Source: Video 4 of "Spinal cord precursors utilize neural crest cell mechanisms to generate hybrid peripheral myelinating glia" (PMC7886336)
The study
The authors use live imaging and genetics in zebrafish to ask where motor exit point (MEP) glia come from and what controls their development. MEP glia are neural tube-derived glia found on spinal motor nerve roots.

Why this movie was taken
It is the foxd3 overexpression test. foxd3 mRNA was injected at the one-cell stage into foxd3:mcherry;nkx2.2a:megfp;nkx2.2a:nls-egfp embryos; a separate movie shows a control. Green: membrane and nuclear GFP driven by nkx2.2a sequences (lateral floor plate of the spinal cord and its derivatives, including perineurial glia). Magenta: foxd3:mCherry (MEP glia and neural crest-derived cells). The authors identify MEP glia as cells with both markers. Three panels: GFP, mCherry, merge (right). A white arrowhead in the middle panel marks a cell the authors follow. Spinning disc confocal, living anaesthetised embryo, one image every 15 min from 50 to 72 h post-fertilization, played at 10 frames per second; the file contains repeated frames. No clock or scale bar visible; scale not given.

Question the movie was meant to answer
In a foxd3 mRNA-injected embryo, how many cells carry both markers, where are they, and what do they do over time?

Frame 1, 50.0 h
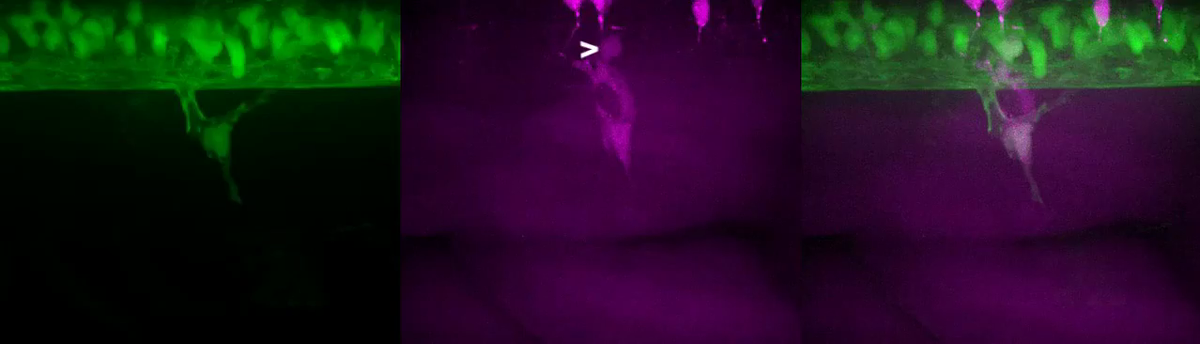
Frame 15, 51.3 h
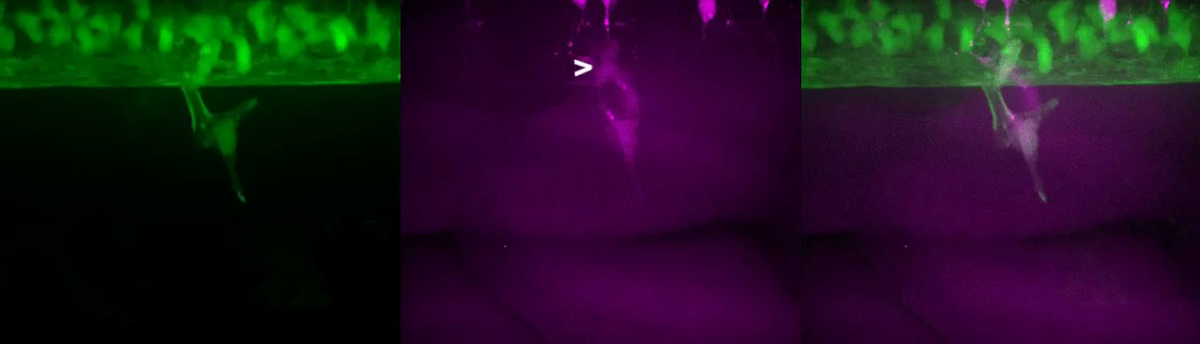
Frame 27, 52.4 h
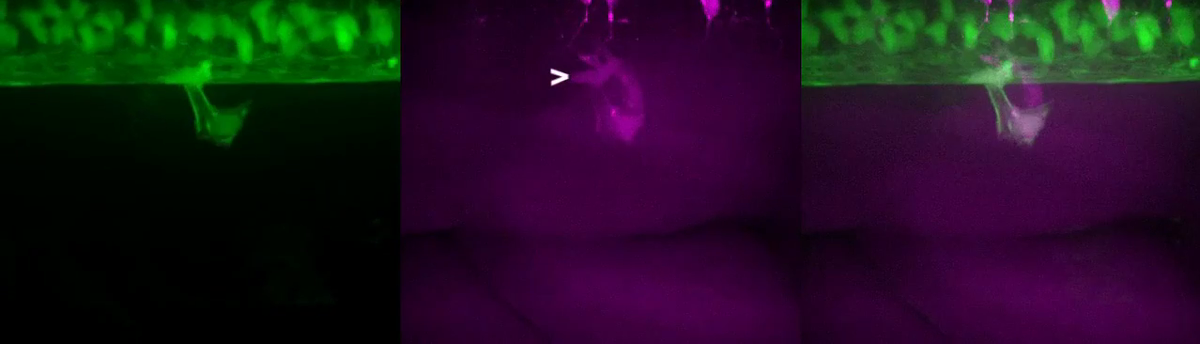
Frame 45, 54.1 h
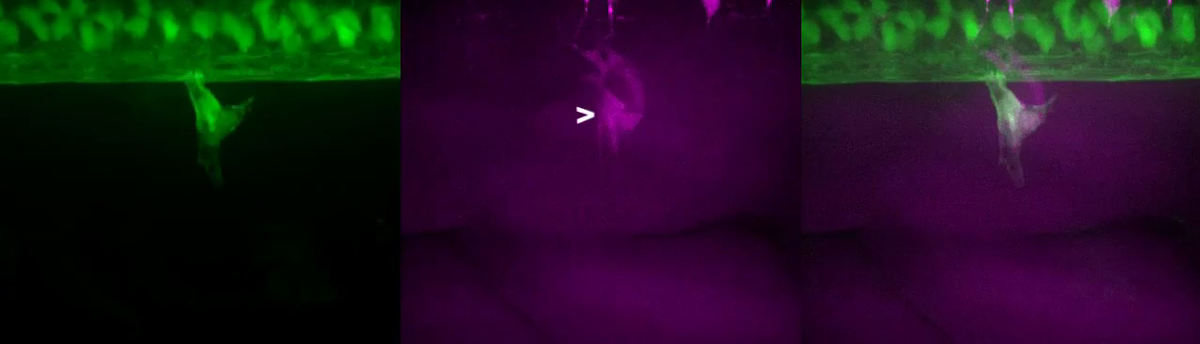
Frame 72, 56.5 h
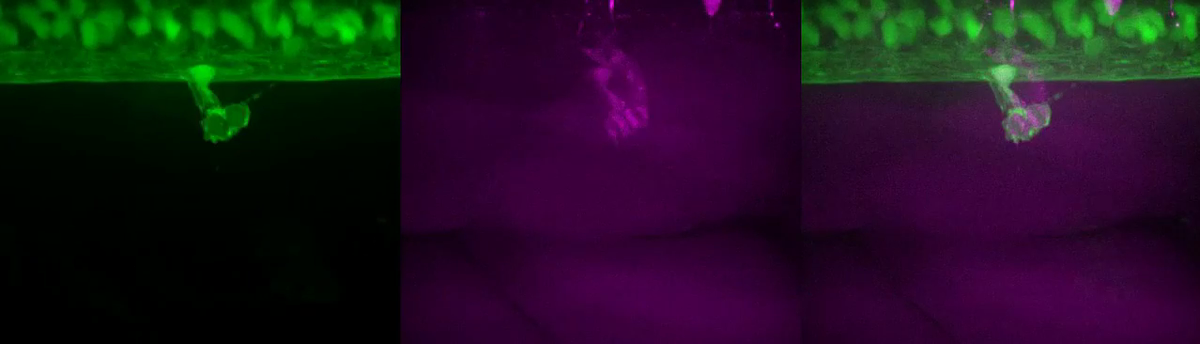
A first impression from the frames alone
A second double-positive founder leaves the cord onto a root that already has one. Seen: a cell with both reporters is outside at 50 h, and the arrowheaded cell, also carrying faint mCherry, leaves by about 54 h. Each later divides. This is the most direct candidate effect of extra foxd3: added recruitment of founders rather than added proliferation. Injected mRNA is normally short-lived relative to 50 h (established knowledge), so any effect would probably reflect an early, lasting change in nkx2.2a-lineage cells (inference). One root cannot establish causation, and the total number is not clearly above the control movie as described in my notes.

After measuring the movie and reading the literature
A second glial founder joins one nerve root
In one zebrafish embryo given extra foxd3, a second glial founder cell leaves the spinal cord onto a nerve root that already has one; the source paper filmed and reported this very event, and one root cannot show that foxd3 caused it.

Motor exit point (MEP) glia normally come from one founder per motor root. The first reader saw a second double-positive cell leave the cord onto a root that already has one. What cannot be tested comes first: this is one root in one injected embryo, no other injected movie exists, and the second cell's ancestry is off film. So cause is untested here.

The event is real. At 50 h one GFP+/mCherry+ cell is outside. A second lies in the ventral cord with about twice the mCherry of two floor-plate neighbours and an mCherry outline matching its GFP (r 0.80, falling to 0.47 by frame 12; neighbour at or below zero). By about 54.1 h its body is 27 px outside, with no comparable drift. The first cell divides near 56.5 h, the brighter one near 70-71 h.

It is also what the movie was published to show. The text and Video 4 legend report an additional MEP glial cell exiting after foxd3 mRNA, and Fig. 3I plots 0.54 versus 0.08 extra CNS-located cells per hemi-segment. Those group counts, not this movie, support a foxd3 effect. They count cells in the cord, so exits per root remain unreported in what I read, and an extra division within the floor plate is not excluded. Exit near 54 h is not itself abnormal: 9.39% of control MEP glia are still in the CNS at 55 hpf.

The paired control is weak. In Video 3 the founder is outside from frame 1, and two adjacent mCherry+ bodies seem present before any filmed division, although peak-finding separated them in GFP in only 6 of 16 frames. Divisions follow on both sides, so this injected root does not end with clearly more cells than that control. Video 7 does show one founder exit and divide, and clonal data assign 96.67% of MEP glia to a shared precursor.

Rivals are a spontaneous second founder, a lagging sister, or, less likely because of the mCherry, a perineurial cell.

One side observation failed its repeat test. While founder 1 divided, founder 2 withdrew from +20 to -8 px and later re-emerged. At three other divisions, one later on this root and two in Video 3, no neighbour did so. It may be chance or mechanical.

Verdict: observation confirmed, cause inferred, already the source paper's own result.

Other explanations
1) A second founder that would have come without foxd3, about 20%. For: 0.08 extra CNS cells per control hemi-segment; 3.33% of 214 MEP glia assigned to a distinct precursor. Against: uncommon in controls.
2) Lagging sister of founder 1: untestable, as no division is seen before frame 1. About 25%, and compatible with either cause. For: same reporters, same exit. Against, weakly: founder 2 has about twice the GFP and less mCherry at frame 1, which age alone could explain.
3) Perineurial glia (nkx2.2a+ foxd3-, same exit), about 7%. Against: mCherry about twice that of neighbours in the cord.
4) Overlap or drift, about 3%. Against: frame 1 shape match and stable cord edge. For: DRG overlap after frame 16.

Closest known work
PMC7886336 (opened): same movie, same event, same conclusion. What is left over here is only the timing of the second exit, the weakness of Video 3 as a single-exit control, and one withdrawal. PMC4181976 (opened, passages): MEP glia exit, divide and ensheath motor roots; OPC processes retract on contact with them; no foxd3 overexpression in the passages read. PMC10562931 (opened, passages): review; nothing on founder number in them. Dottori et al. 2001 (not opened; as cited in PMC7886336): foxd3 overexpression in chick neural tube gives extra delaminating crest-like cells. PMC12873578 and PMC6190867: search entries only.

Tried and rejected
Brightest-pixel tracking jumped to floor-plate nuclei in some frames and to the cord edge in others; replaced by a thresholded component track. Peak-finding for two bodies in Video 3 was inconsistent: GFP gave two peaks in only 6 of 16 frames tested (10, 103, 142, 151, 160, 178) and one in the rest, so the two-cell reading there before division rests on images and is not firm. The Video 7 crop missed the cell until about frame 200; the full-field sheet was used. Withdrawal at division as a general behaviour: not repeated. Bleed-through and drift: rejected.

